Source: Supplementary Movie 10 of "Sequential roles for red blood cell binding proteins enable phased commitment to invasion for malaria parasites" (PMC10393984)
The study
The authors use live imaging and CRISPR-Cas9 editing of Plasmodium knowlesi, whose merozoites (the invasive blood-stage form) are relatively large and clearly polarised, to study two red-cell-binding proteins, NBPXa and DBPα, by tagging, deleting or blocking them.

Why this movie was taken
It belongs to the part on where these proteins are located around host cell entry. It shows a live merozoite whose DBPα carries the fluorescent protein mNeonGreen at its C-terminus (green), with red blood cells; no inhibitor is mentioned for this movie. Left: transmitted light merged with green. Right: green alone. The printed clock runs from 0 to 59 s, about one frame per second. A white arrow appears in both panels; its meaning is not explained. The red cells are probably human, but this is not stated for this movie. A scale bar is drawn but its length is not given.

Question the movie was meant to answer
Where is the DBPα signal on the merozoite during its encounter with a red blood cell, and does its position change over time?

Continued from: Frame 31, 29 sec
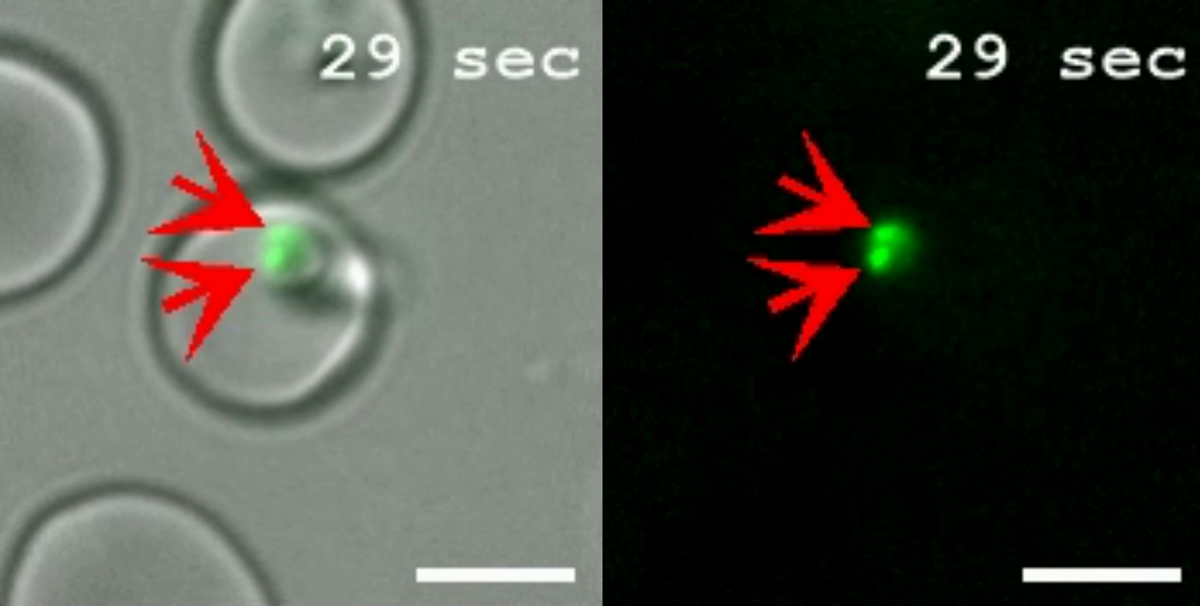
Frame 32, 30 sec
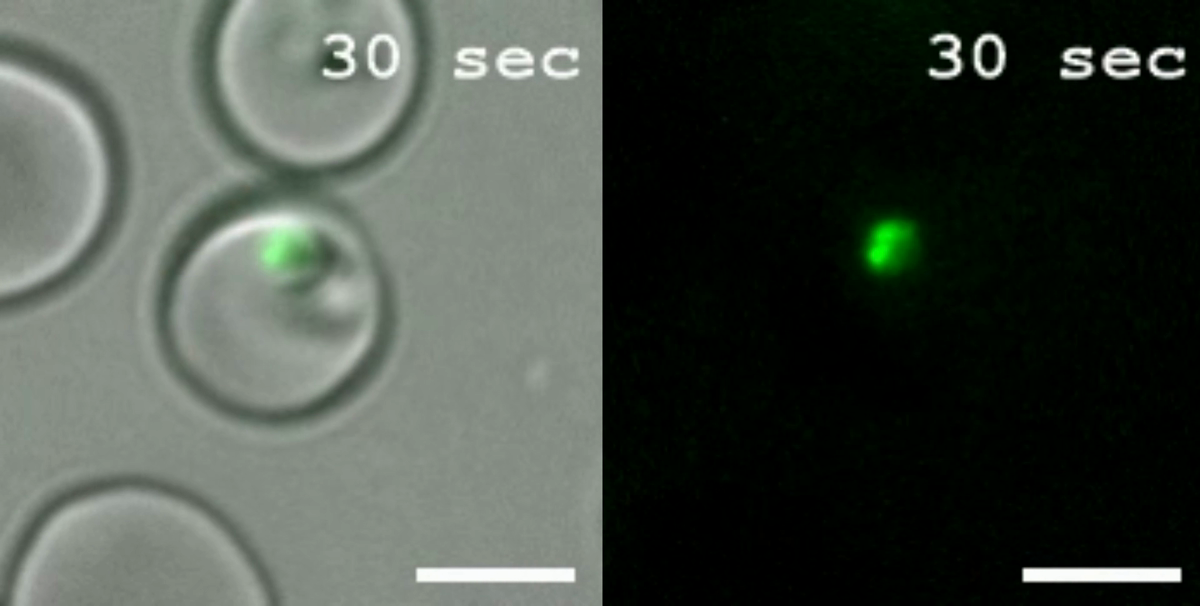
The red cell relaxes at its rim while the inner merozoite keeps its place. The blunt corner is gone within a second and the outline is nearly round again, as expected if pulling there eased and the elastic membrane skeleton recoiled. The outer merozoite's refractile part now lies just inside the outline, roughly 0.7 µm from where it was. It probably slid or rolled over the cell's face, perhaps helped by a slight tilt of the host; such a shift does not demonstrate entry by this second parasite. A compact dark hollow remains beside the inner merozoite, so the host is probably still puckered there.

DBPα stays in the same two foci, slightly closer together, with weaker signal curving from one of them along the parasite's edge. Their persistence while the host changes shape suggests the pattern belongs to the parasite rather than to passing membrane folds. It fits clustered apical DBPα better than a junction, and DBPα shows no clear redistribution.

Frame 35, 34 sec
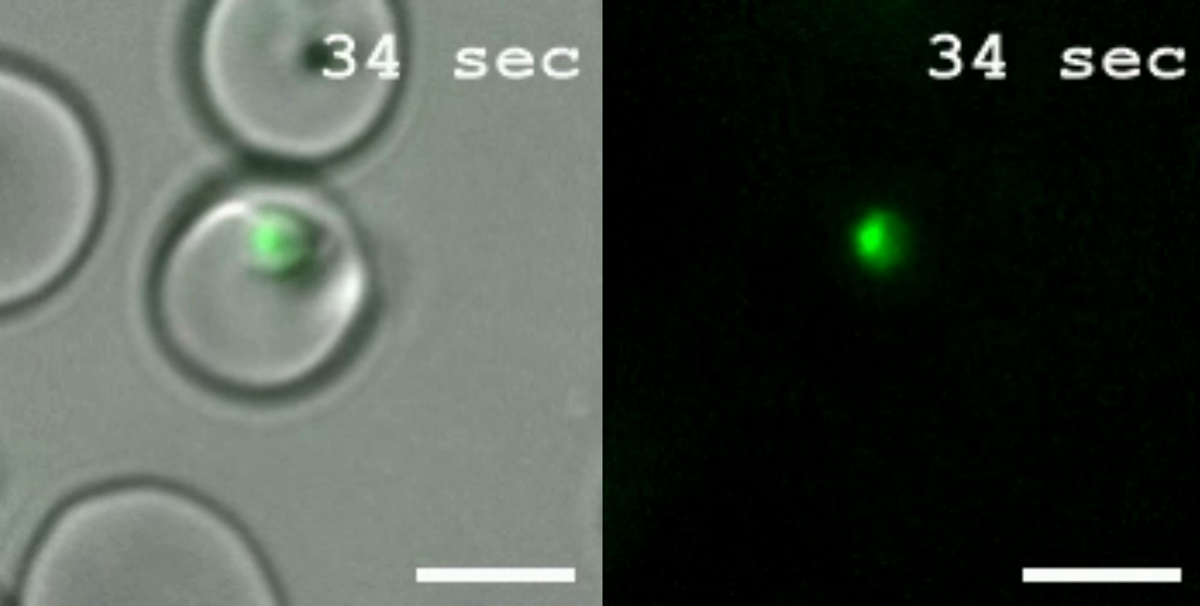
The inner merozoite holds its position in the red cell while its DBPα pattern simplifies. The two foci draw together by 32 s and read as a single focus from 33 s, still on the side away from the hollow, with weaker signal across the rounded body. Two microneme clusters could overlap like this if the parasite turned; in other work *P. falciparum* merozoites spin inside the new vacuole after entry (PMC8206130). Blur could also merge foci this close. Total DBPα signal barely changes, so the simpler pattern does not mean loss. The dark hollow still curves around the parasite's rim-facing side, so the host remains puckered there.

The outer merozoite's refractile part, which had moved inward, stretches toward the rim at 33 s and lies against it by 34 s, where the outline bulges slightly. This reversal favours a tethered parasite rocking or sliding on the surface over one entering. The two red cells drift together, so adhesion between them persists.

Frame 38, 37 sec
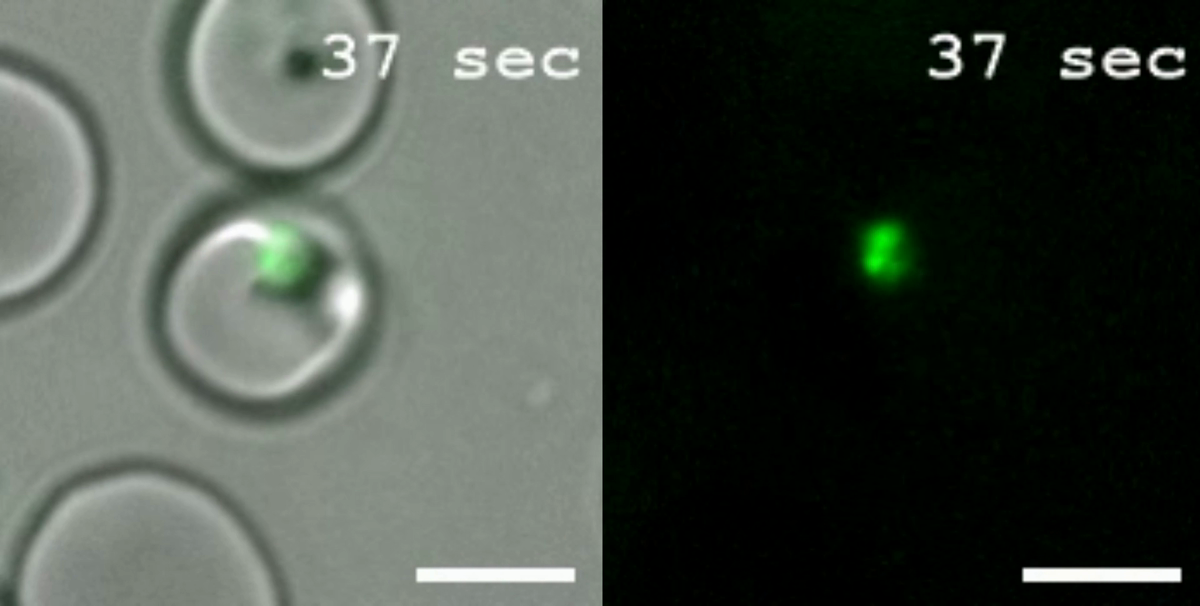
The host membrane buckles more strongly around the inner merozoite, which holds its site. By 36-37 s the dark hollow is larger and sharper-edged, reaching toward the rim, where the outline flattens beside the outer merozoite. This fits a progressing host response around the entered parasite, with local pulling by the outer one possibly adding to it; tilt of the host could contribute.

The outer merozoite swings beyond the rim at 36 s and is back as a compact refractile body just inside the outline at 37 s. Such a rapid reversal favours a tethered parasite rocking on the surface, not one being internalised. It shows no clear DBPα even when its refractile part is sharp, so its DBPα-rich tip is probably out of focus, although depletion is possible.

DBPα on the inner merozoite stays a single main focus through 35 s, then separates into two or three patches by 37 s. This reversal favours turning or refocusing of clustered DBPα over a one-way change.

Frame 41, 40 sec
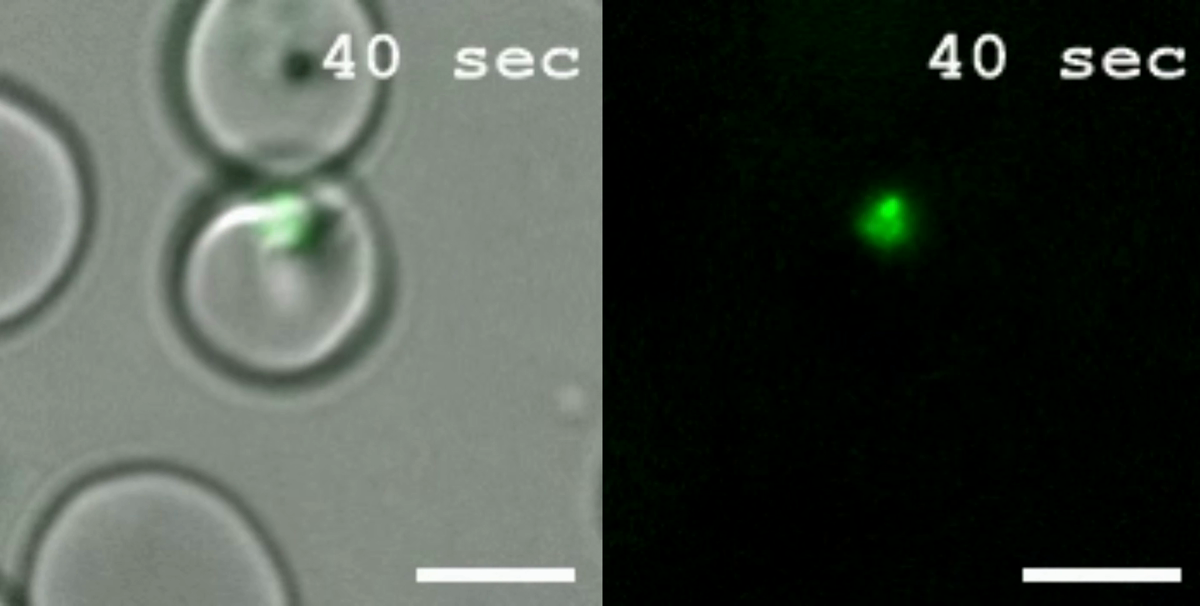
The red cell carrying the inner merozoite is pushed or drawn into the neighbouring red cell. The lower cell moves nearly a micrometre toward the upper one, which barely shifts, and by 40 s their rims overlap. Drift, adhesion between the cells, or pulling by the outer parasite could each cause this. Relative to its host, the inner merozoite shifts only about half a micrometre. The dark hollow beside it shrinks and the flattened rim rounds up at 40 s, so the local deformation is not steadily increasing; a tilt of the host could contribute.

The outer merozoite slides along the rim through 39 s, then is no longer visible there. A blurred pale patch appears over the cell's middle at 40 s, probably this parasite, out of focus after crossing the host's face. Its disappearance from the rim is not evidence of entry.

DBPα on the inner merozoite stays in closely spaced patches, with the smallest, brightest one now on the side toward the cell contact. This fits turning of clustered DBPα; loss or a sweep along the body is still not evident.

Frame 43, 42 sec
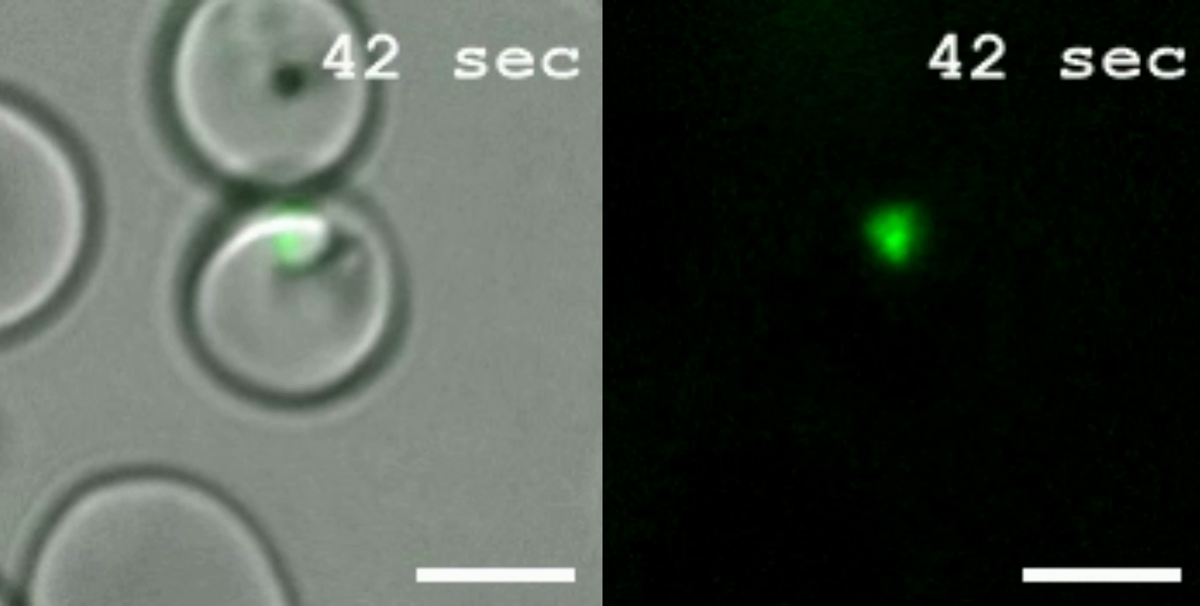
The inner merozoite moves with its red cell as the host shifts roughly half a micrometre and slightly relaxes its press against the neighbour. The parasite now shows as a compact, rounded pale body against the rim, and the broad dark hollow has become a narrow crescent hugging its edge. Such a sharply outlined round body, carried by the host, is what a parasite enclosed by host membrane should look like, but a tilt or sharper focus would look similar and a vacuole membrane is not resolved.

DBPα remains on this body in closely spaced patches, but its brightest focus has moved from the side facing the cell contact to the side facing the host's interior. With no obvious loss of signal, turning of the parasite is the simplest explanation; local redistribution is possible. The pale patch over the host's centre fades, consistent with the outer merozoite leaving focus, though its identity remains uncertain.

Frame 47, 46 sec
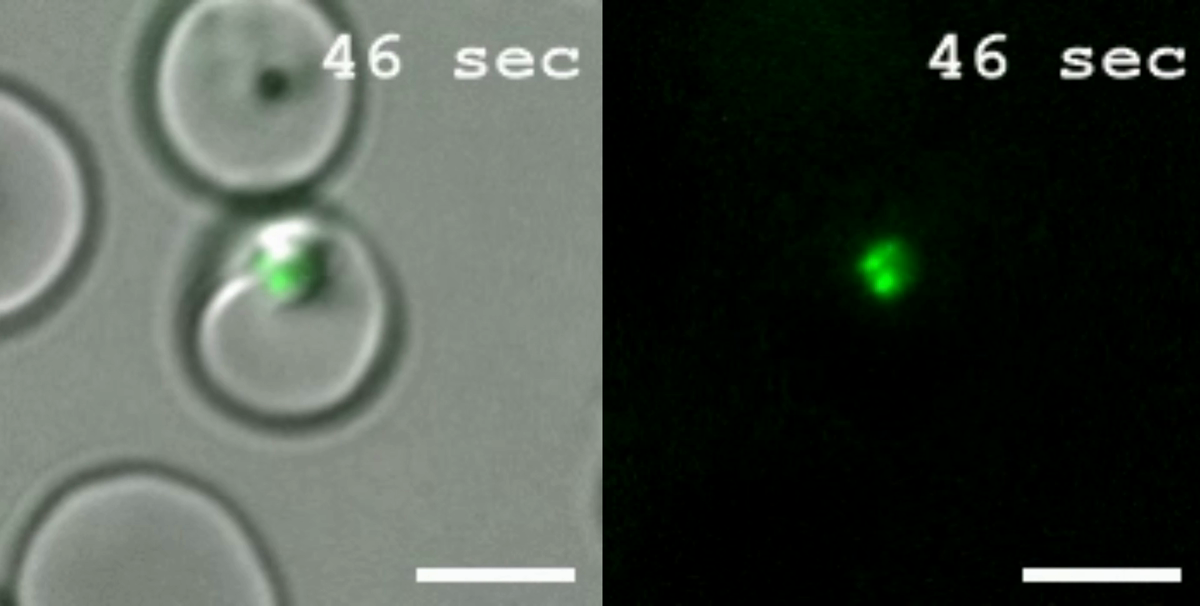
The red cell now folds inward at the inner merozoite. By 46 s its rim no longer passes smoothly behind the parasite but curls in and ends against it, while the dark hollow on the parasite's other side thickens. The host is also narrower, about 6.6 µm across compared with 7.4 µm at 20 s, whereas the neighbouring red cell keeps its width. Membrane taken into the vacuole and a host becoming more spherical after invasion would explain both changes (PMC8206130, in *P. falciparum*), though tilt of the host could contribute.

The outer merozoite reappears at the rim by 43 s and slides about 2 µm back toward the cell contact, ending against the inner parasite. This supports loss of focus rather than entry as the cause of its disappearance at 40 s. Its arrival may add to the fold, and overlap now makes the two bodies hard to separate.

DBPα on the inner merozoite resolves into two main foci from 43 s, with weaker signal beside them. The foci keep a spacing of about 0.7-0.8 µm as the host folds, so a stable clustered pool moving with the parasite fits better than dispersal or rearward sweeping.

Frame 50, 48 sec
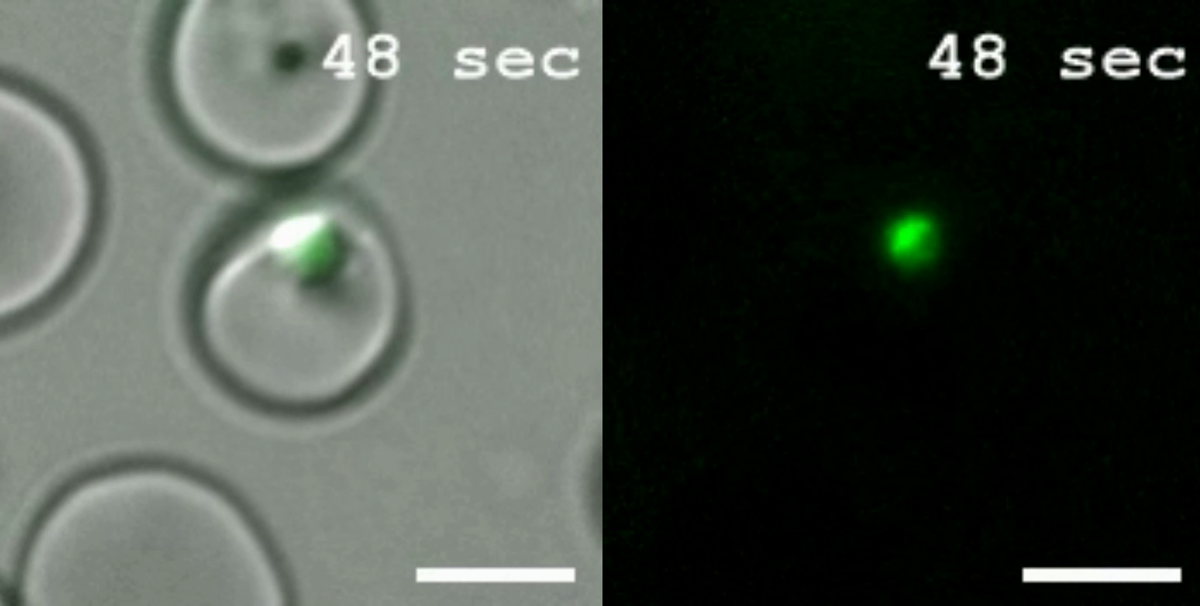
The red cell's inward fold reaches its deepest point and then springs back. At 47 s the rim runs almost straight into the merozoites. By 48 s it sweeps outward past them again, leaving a blunt corner where they sit. The parasite bearing the DBPα signal ends roughly 0.7 µm nearer that rim relative to its host, so it is carried in and out with the fold. Elastic recoil of the membrane skeleton would explain this. Folding that comes and goes suggests a host still adjusting its shape around the parasite rather than one steady push. The upper red cell also moves away by about a micrometre, and if the cells adhere it may have helped draw the fold out. A dark hollow persists on the parasite's inner side, so some puckering probably remains.

DBPα's two foci become one compact patch at 47 s, then a short bright band on the rim-facing side with weaker signal inward. Turning or blurring of clustered DBPα is the likeliest cause, since the signal stays confined to the same small body; secretion or sweeping is not shown.

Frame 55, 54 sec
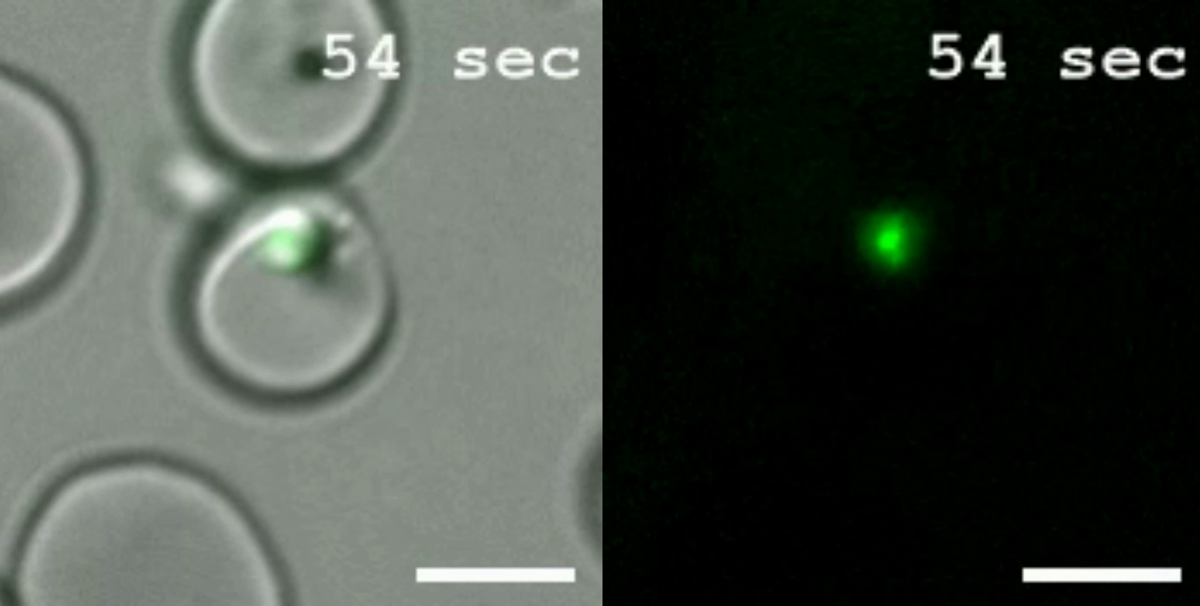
The two merozoites separate while one stays in the lower red cell. A refractile body emerges beside the cell contact by 51 s and moves about a micrometre further out by 54 s. It is probably the outer merozoite sliding away from the rim, although its start is hidden by overlap and a third parasite is possible. It shows no clear DBPα, but it blurs as it leaves, so depletion cannot be inferred.

The inner merozoite stands out as a compact, pale body just inside the rim, and the host's blunt corner rounds up around it. The dark hollow now lies along its flank rather than beneath it, consistent with turning or a shifted pucker. The hollow persists after the companion moves off, so the outer parasite is not needed to maintain it; this supports a host response centred on the inner one.

Its DBPα separates again into two close foci with a weaker third lobe at 50-51 s, then becomes one central focus with a diffuse halo by 54 s. This repeated reversal favours turning and defocus of a clustered pool over one-way redistribution.

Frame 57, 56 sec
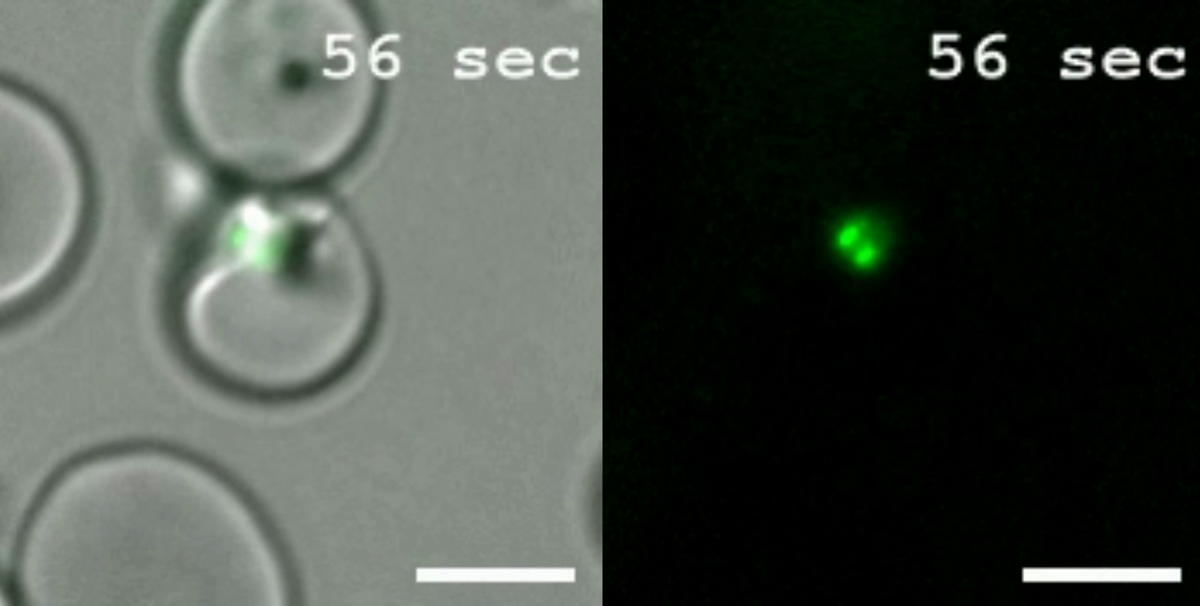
The red cell folds inward at the inner merozoite again, as it did at 46 s. The parasite still sits just inside a smooth rim in the first frame after the last note. About a second later that rim curls in and ends against it, and the parasite lies roughly half a micrometre nearer the free side relative to its host. The outer merozoite is no longer beside it, so the fold probably arises from the host membrane around the entered parasite, although tilt or the pressed neighbouring cell could contribute.

DBPα splits from one blurred focus into two, about 0.7 µm apart, before the fold appears, so the fold did not cause the split; refocusing or turning probably did. The two foci then lie near where the inturned rim meets the parasite, one toward the outside and one toward the host's interior. Two sides of a junction ring would fit that geometry, but the same spacing has recurred in other orientations, so paired clusters carried by a turning parasite remain at least as likely.

The refractile body outside the contact shifts with the red cells, so it may still be tethered rather than leaving.

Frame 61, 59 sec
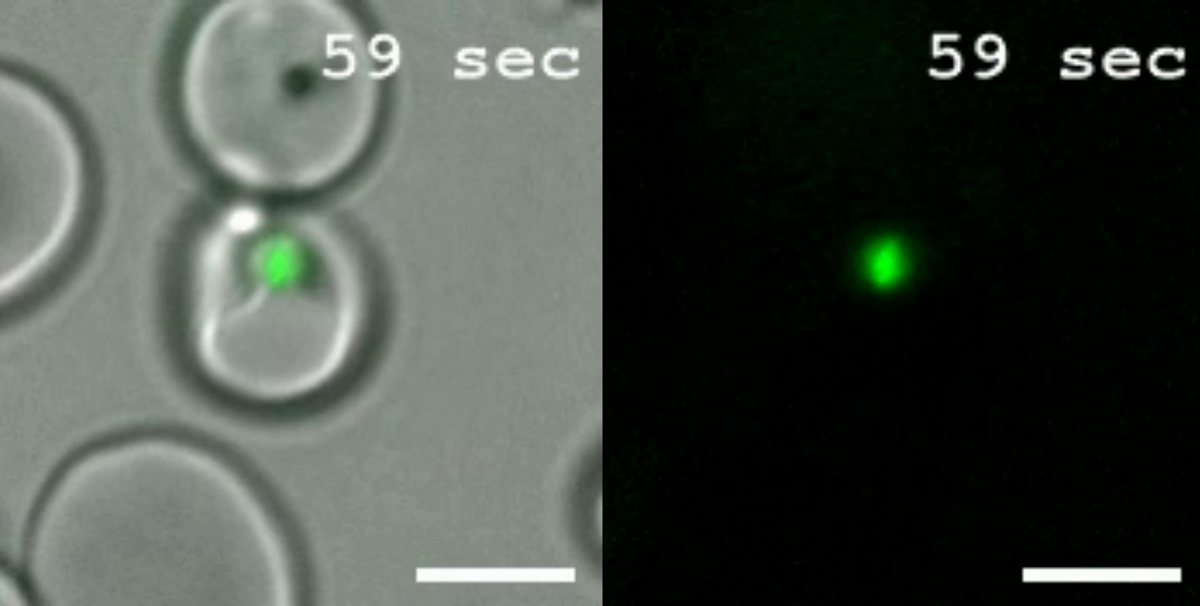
The red cell stretches lengthwise and its fold opens around the inner merozoite, which ends well inside a smooth outline. At 57-58 s the rim still folds in against the parasite; by 59 s the outline passes outside it, leaving a fine crease that ends at its body, ringed by the dark hollow. The parasite shifts about a micrometre relative to its host, but mostly sideways, ending only about 0.4 µm nearer the host's centre. It had already lain as deep soon after 20 s, so this is the host reshaping around a parasite that had probably entered earlier, not entry beginning now. The host is about 6.4 µm across its short axis, still narrower than before. No vacuole membrane is resolved, so enclosure remains an inference.

DBPα moves with this body, from two foci through a merged patch to one bright focus by 59 s. Blur or turning could explain the merging; DBPα shows no obvious loss or rearward sweep. A refractile spot at the rim stays where the fold was and is probably folded membrane or debris.

The refractile body that I thought tethered outside probably crossed onto the upper red cell by 57 s, without detectable DBPα, then left focus.

